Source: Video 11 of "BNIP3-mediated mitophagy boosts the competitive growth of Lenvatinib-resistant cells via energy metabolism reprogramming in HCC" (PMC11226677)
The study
The authors grow human hepatocellular carcinoma cells made resistant to the drug lenvatinib together with drug-sensitive cells of the same line, and ask whether the two populations affect each other's growth and survival and whether energy metabolism plays a part.

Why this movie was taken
It appears to be the untreated control for two companion movies of the same co-culture, one in low glucose and one with Calcitriol. Resistant Huh7R cells and sensitive Huh7m cells were seeded at 1:1. Huh7m stably express mCherry (red); Huh7R carry no fluorescent label and appear grey in the transmitted-light image. mCherry marks cell identity only; it is not a death or metabolism reporter. Single field with black side bars, high content imaging, 10X objective. The methods give one image every 30 min for 48 h after cell attachment; the file has more frames than that, so frames do not map simply onto time points. No clock or scale bar is visible in the frames supplied.

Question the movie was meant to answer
Without added treatment, how do the number and appearance of the red and unlabelled cells change over 48 h in shared culture?

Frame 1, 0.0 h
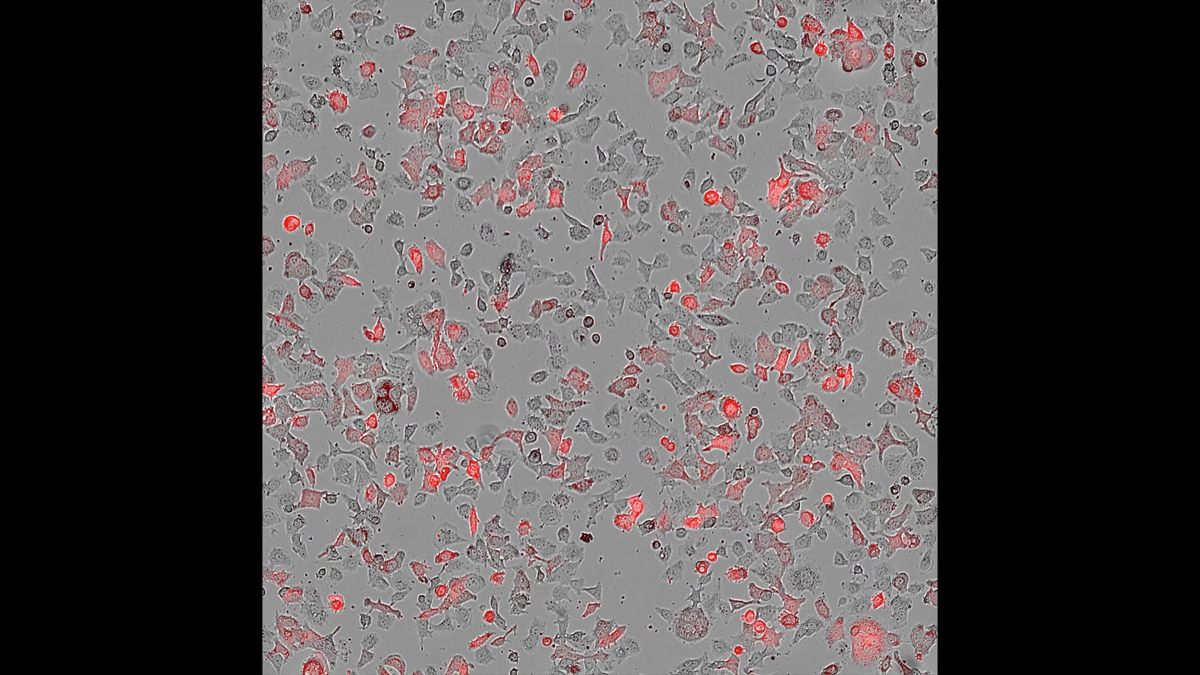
Two versions of one hepatocellular carcinoma line share this dish: drug-sensitive Huh7m cells, carrying mCherry as an identity tag, and unlabelled lenvatinib-resistant Huh7R cells. Lenvatinib blocks receptor tyrosine kinases, including FGF and VEGF receptors, and Huh7 growth is known to lean on FGF19-FGFR4 signalling. No treatment is added here, so any advantage must come from intrinsic growth and survival or from interactions between the populations: competition for glucose and space, secreted factors, or direct contact. This movie sets that baseline.

The cells have attached but are far from confluent, with bare substrate between single cells and small islands. Many are flat and polygonal or drawn into points, so they have adhesions and are spreading; others remain compact with spiky margins, probably still spreading or partly retracted. The two populations intermingle, and labelled and unlabelled cells already touch within the same islands, so short-range interactions are possible from the start. mCherry varies widely between Huh7m cells, probably through unequal expression and, in rounded cells, greater thickness; very dim cells could be miscounted as Huh7R. Scattered round cells may be entering mitosis, poorly attached or dying, which one frame cannot separate. A few very large cells are probably polyploid, as is common in hepatoma lines.

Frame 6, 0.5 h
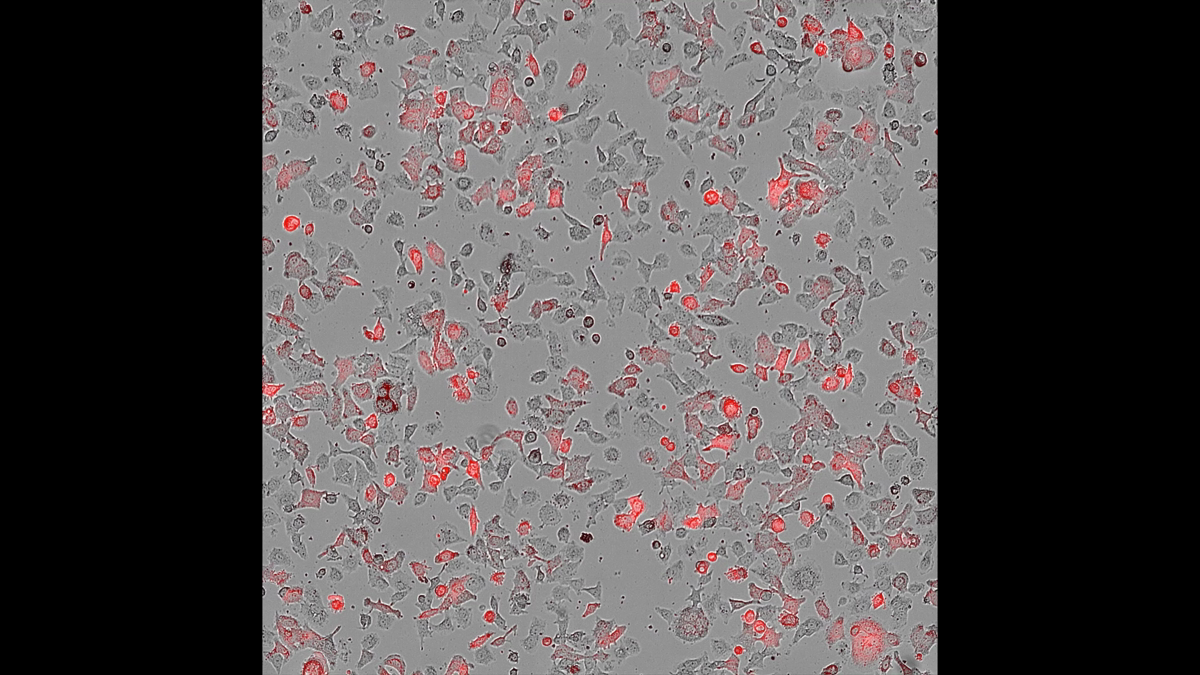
Neither population visibly changes over this interval: the same Huh7m and Huh7R cells keep the same outlines, contacts and mCherry levels, and none divides, detaches or dies. Even the fine spikes and pointed tips at the cell edges stay in place. In living, spreading cells, actin-driven protrusions normally extend and retract within minutes, so such complete stillness over a real half hour would be surprising. More likely these frames repeat one recorded time point, since the file holds more frames than the half-hourly schedule would give.

The lack of movement therefore says nothing about motility, health or competition. It also leaves the round cells unresolved: a cell staying round here can't be taken as mitotic arrest or death, and the small touching pair of rounded Huh7m cells could be recent daughters, fragments of a dying cell or simply neighbours. The mixed, subconfluent starting state remains the baseline.

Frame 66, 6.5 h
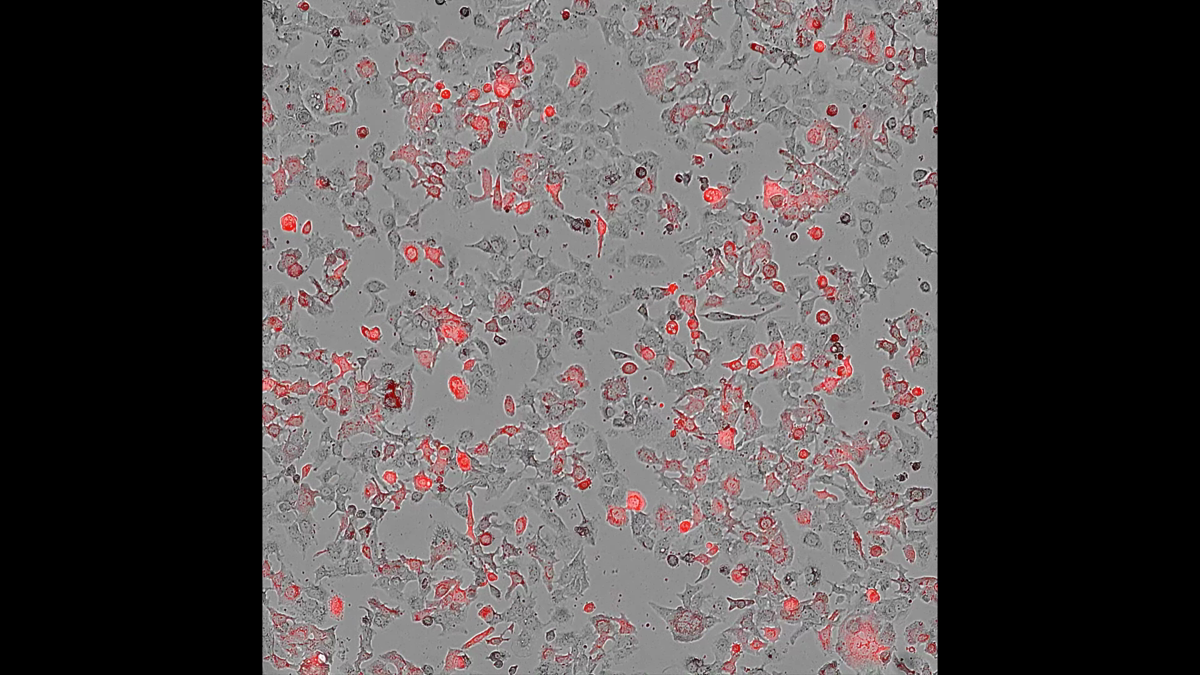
Both populations are now motile, well attached and forming contacts, as expected of healthy epithelial-type cells in untreated medium. Unlabelled Huh7R cells flatten and link into broader, looser sheets across the middle of the field, while Huh7m cells shift and reshape within mixed islands; one Huh7R cell has drawn out into a long spindle, probably because its leading edge outran a slowly releasing rear. Bare substrate remains between islands, so space is not yet limiting.

Both populations are also cycling. One unlabelled cell that had been round from the start became a touching pair around 3.5 h, then its place was taken by flattened cells, which fits mitosis followed by re-spreading. A Huh7m cell left of centre is flat at 1.5 h, a sphere at 2.5-3.5 h, a touching pair by 5.0 h and re-spread by 6.5 h. A very large unlabelled cell low on the right takes another course: it rounds by 2.5-3.5 h, then gives two dark, vacuolated bodies that do not flatten, so its division was probably abnormal or it is dying. Neither population is obviously displacing the other. Cell shapes change from hour to hour, which strengthens the suspicion that the motionless opening was a repeated image.

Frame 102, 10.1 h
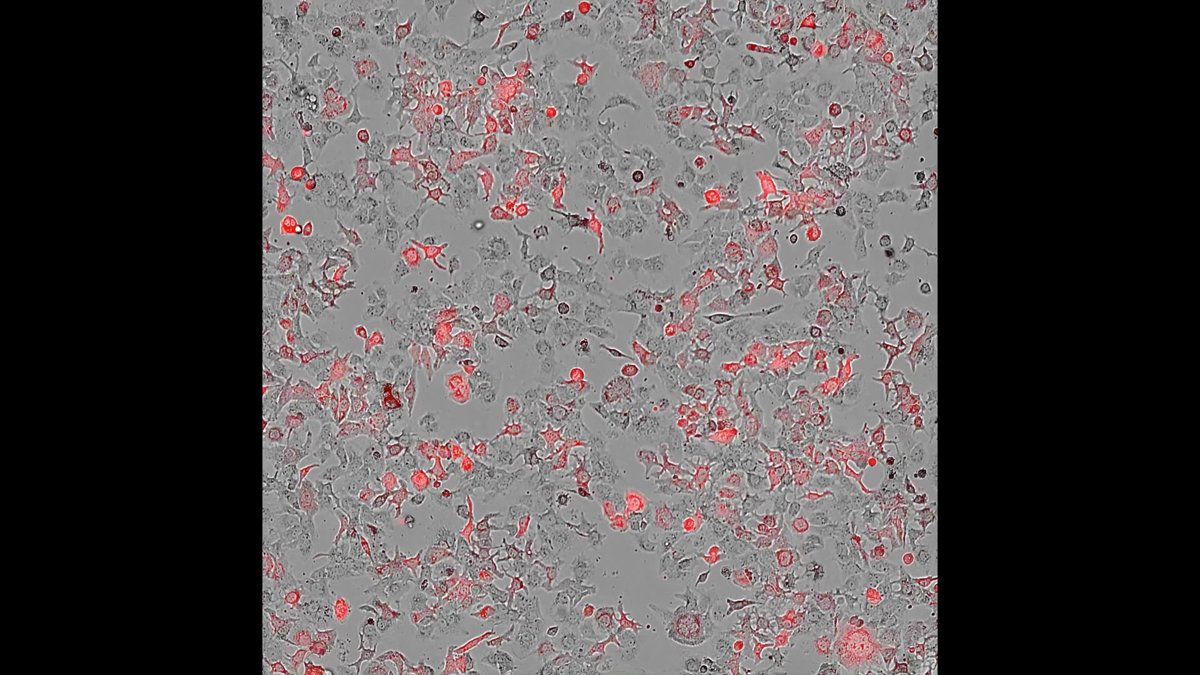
Both populations are now clearly proliferating. Beside a large, bright Huh7m cell, a flat Huh7R cell lets go of the substrate and rounds by 7.7 h, is a touching pair at 8.3 h and has re-spread as flat daughters by 8.9 h. At least two other unlabelled cells follow a similar course. Such quick rounding, splitting and re-attachment is the signature of mitosis, in which focal adhesions are dismantled, cortical actomyosin stiffens and adhesion resumes around cytokinesis, so many round cells here are probably dividing rather than dying.

Huh7m cells divide as readily: a broad, dim cell next to a bright neighbour becomes compact by 9.0 h and a bright sphere by 9.5 h, is two bodies by 10.0 h and is already flattening again at 10.1 h. Three others low on the right round and split between 6.5 and 8.0 h and begin to re-flatten within the next hour. The mCherry gain during rounding probably reflects thickness, not new expression.

Death is less certain. A vacuolated unlabelled cell collapses into an irregular dark mass late in the interval, perhaps dying. Open substrate remains, and neither population clearly outgrows the other.

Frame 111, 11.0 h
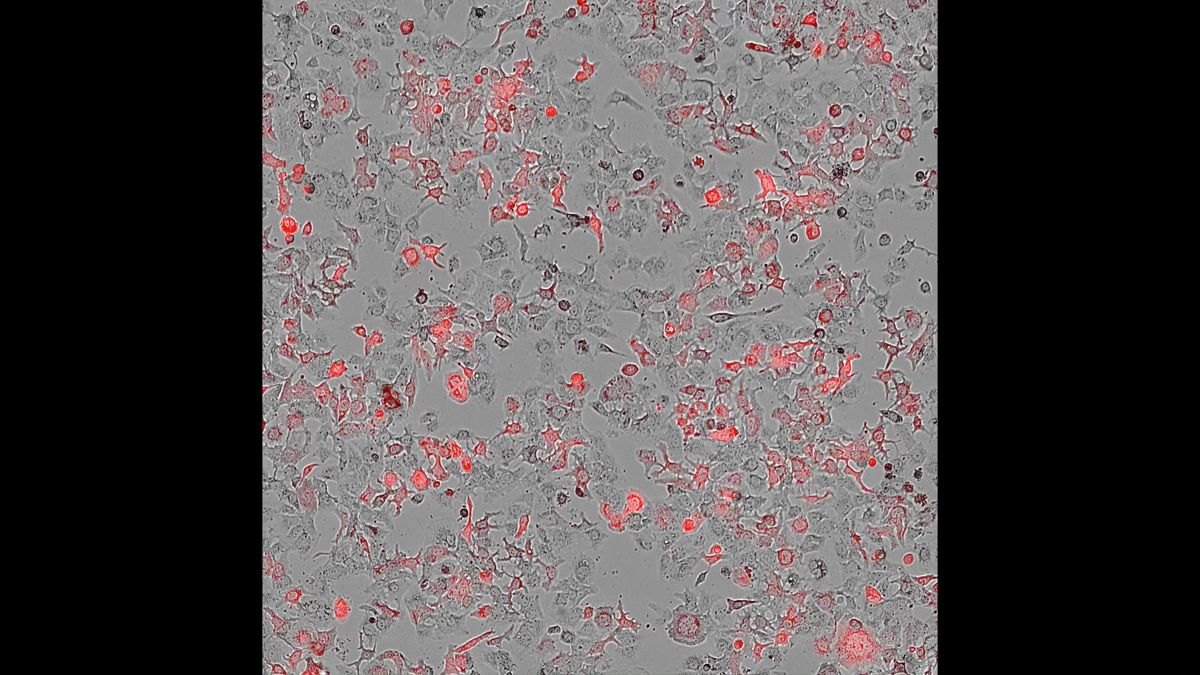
Both populations keep turning over, with spreading, rounding and probable death side by side while the overall mix holds. All of the change comes in one jump between motionless stretches, because each recorded image is held for half an hour of labelled time. That supports the repeated-image reading of the opening and hides the order of events within the step.

A round Huh7m cell near the upper left edge re-attaches as a small spiky cell, while a spread Huh7m cell farther down pulls in and brightens, probably by thickening before mitosis, although simple retraction is possible. Just below the centre another Huh7m cell, rounded into a smooth sphere at 10.1 h, becomes a smaller, uneven body that may be dividing. An unlabelled round cell also appears beside the central gap; it could be mitotic or a loose cell that settled there.

One compact Huh7m cell above and right of centre, already ragged before the step, is now a cluster of lobes with no sign of re-spreading, which resembles apoptotic blebbing. Some death in untreated culture is normal background turnover. These few cells give no sign that contact with Huh7R caused it, and neither population is clearly gaining.

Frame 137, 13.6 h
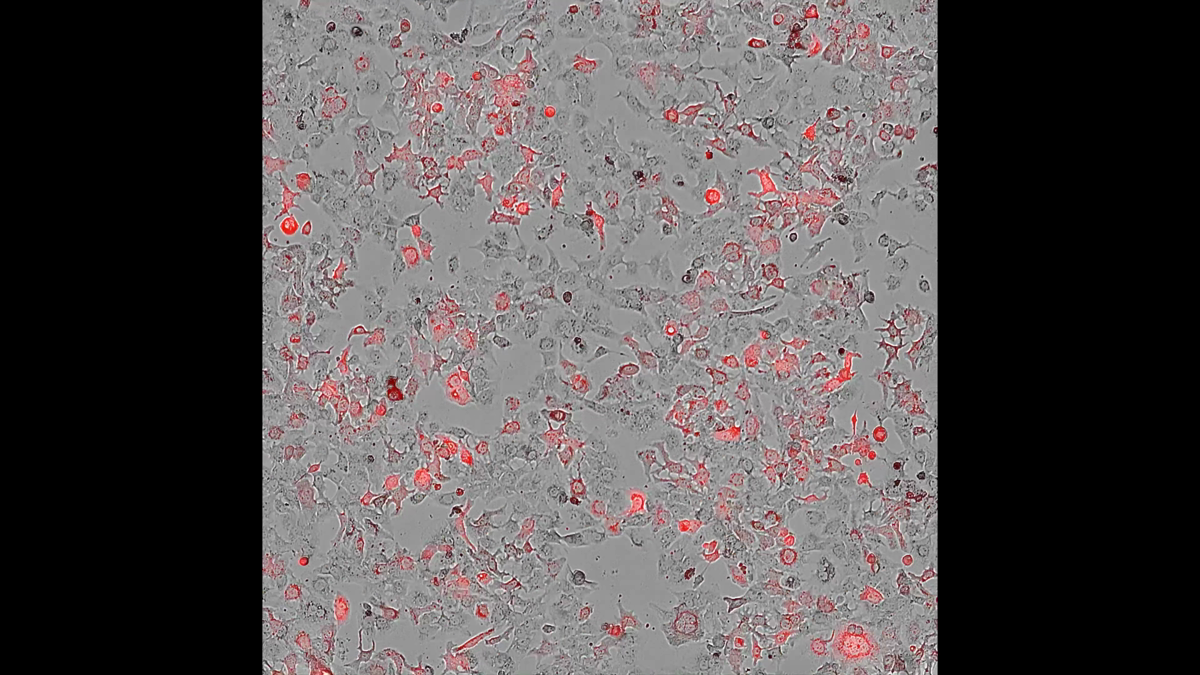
Division and death are both continuing in the mixed layer, now in cells that can be followed through the whole sequence. A flat Huh7m cell low on the right side rounds and brightens by 11.9 h, looks lobed at 12.7 h and is a touching pair of compact cells by 13.2-13.6 h. This fits mitotic rounding and cytokinesis, and the brief lobing is probably cortical blebbing during the split. The uneven Huh7m cell just below the centre also turns out to be dividing: it is a pair by 12.0 h and one daughter is spreading by 12.5-13.0 h. Lobing alone therefore doesn't prove apoptosis, but the lobed Huh7m cell above and right of centre stays a small ragged clump throughout and never re-spreads, so death remains the better reading there.

An unlabelled cell, round in the upper centre at 11.0 h, follows the same path: it stays round until about 12.3 h, then breaks into a dark, irregular clump and does not re-spread. That suggests death, perhaps during a failed mitosis. The long Huh7R spindle shortens, consistent with a trailing edge finally releasing. Open substrate persists, and neither population clearly gains.

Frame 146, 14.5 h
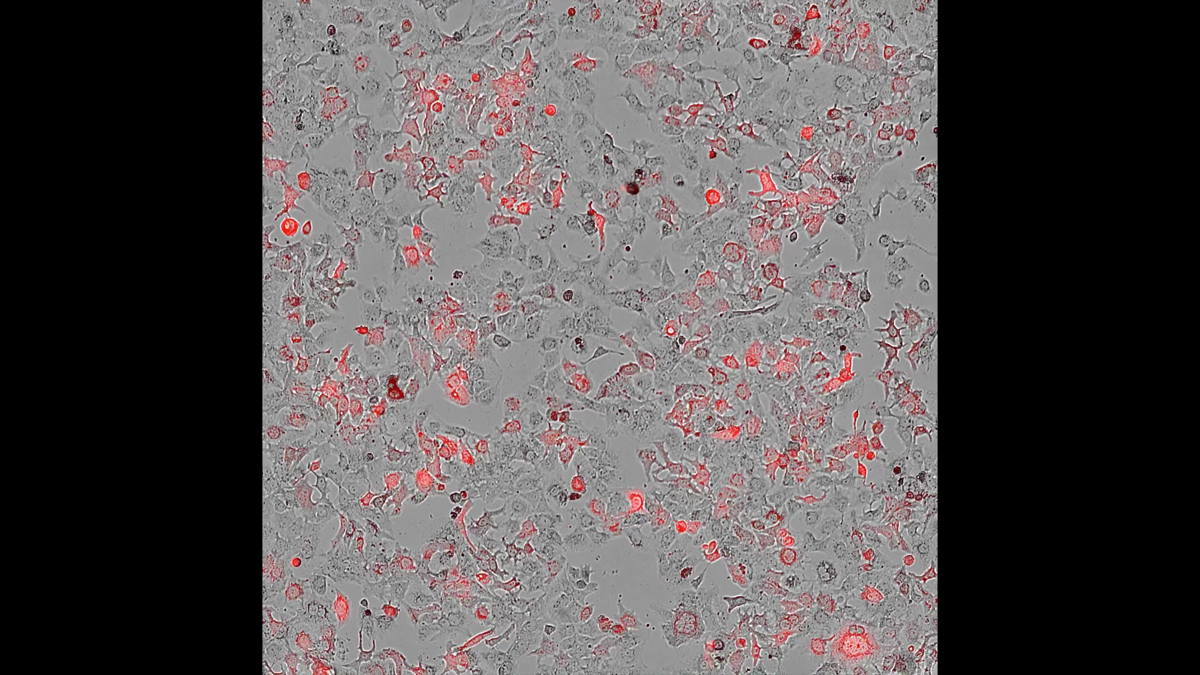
Huh7m cells are the clearest dividers here, completing division while other cells only begin to round, so the sensitive population is still cycling beside Huh7R. A compact, dim Huh7m cell just below the centre becomes a touching pair, and a bright round one near the right edge is replaced by two smaller bodies. Both fit cytokinesis, with daughters sharing the volume and mCherry of the parent. A spiky Huh7m cell in the upper right pulls in, perhaps entering mitosis, though retraction looks the same. An unlabelled round cell by the lower gap gives way to a small, irregular attached group, probably daughters re-adhering.

Beside the dead-looking clump in the upper centre, a dark, weakly mCherry-positive round body appears abruptly. It is probably a loose, dying Huh7m cell that drifted in, since no spread cell is seen rounding up there.

All this falls in one step between 14.0 and 14.2 h. Gaps remain open, and a handful of Huh7m divisions doesn't show that either population is winning.

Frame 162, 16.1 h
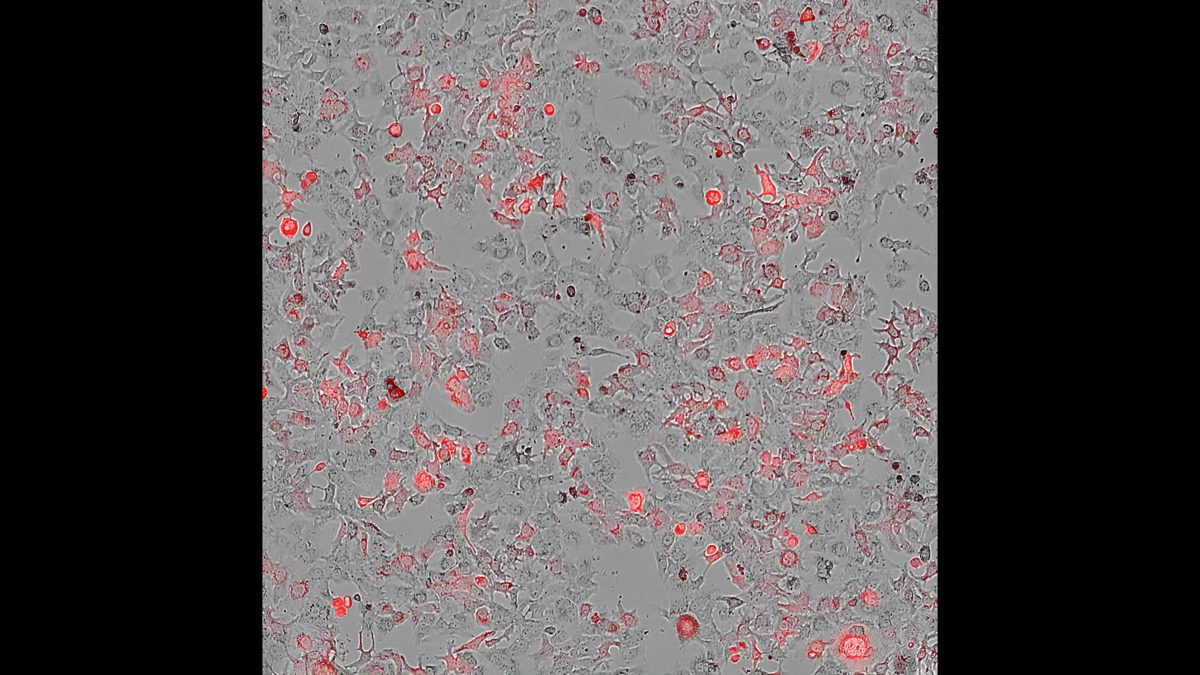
Huh7m cells are still entering and completing mitosis, now including one of the giant cells. Low in the field, right of centre, that broad, dim cell contracts by 15.6 h and is a smooth, bright sphere by 16.1 h, as expected when focal adhesions are released and cortical tension rises at mitotic entry. It is probably polyploid, so its mitosis could be slow or multipolar, but no split is visible yet. The other giant Huh7m cell stays flat.

Smaller cells go faster. In the upper left a dim Huh7m cell is flat at 14.5 h, round at 15.0 h, a pair by 15.5 h and re-spread by 16.0 h, and two unlabelled cells on the left pass through a pair stage at 15.0 and 15.5 h. A Huh7m cell near the lower left edge is spread until 15.0 h, round at 15.3 h and a compact cluster by 15.6 h, probably blebbing or unusual cytokinesis, although fragmentation is possible. Another, in the upper left, rounds by 14.8 h and remains undivided. A tapered Huh7m cell leaves its island on the right and crawls across neighbouring cells, so contact does not lock cells in place.

The dark body beside the dead clump is gone by 14.8 h, supporting loose, dying material. Open gaps persist, without clear displacement of either population.

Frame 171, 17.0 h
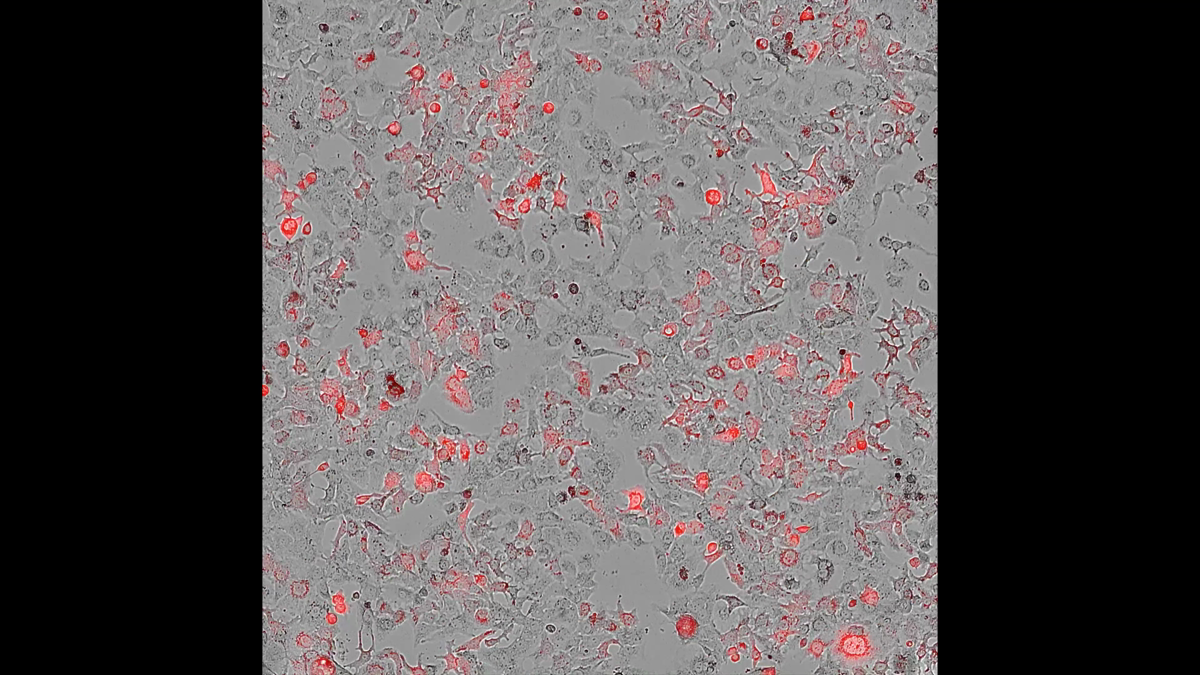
Huh7m cells are moving in and out of the rounded state, but the giant cell has not divided: it remains a single sphere with a slightly rougher rim at 17.0 h. A long mitosis would fit a polyploid cell whose many chromosomes satisfy the spindle checkpoint slowly, but an hour is too short to call it arrest.

The clustered Huh7m cell near the lower left edge becomes a touching pair plus a separate round body. Three bodies could mean multipolar division, but fragmentation or a neighbour drifting in remains possible until they re-spread. Two flat Huh7m cells in the upper left contract and brighten, perhaps entering mitosis, while a large round one near the left edge grows a pointed tip, as if re-attaching.

A dark, spiky unlabelled cell below the left-central gap gives way to flat cells, consistent with re-spreading rather than death. These changes fall in one step between 16.4 and 16.6 h. The gaps remain open, with no clear shift in the mix.

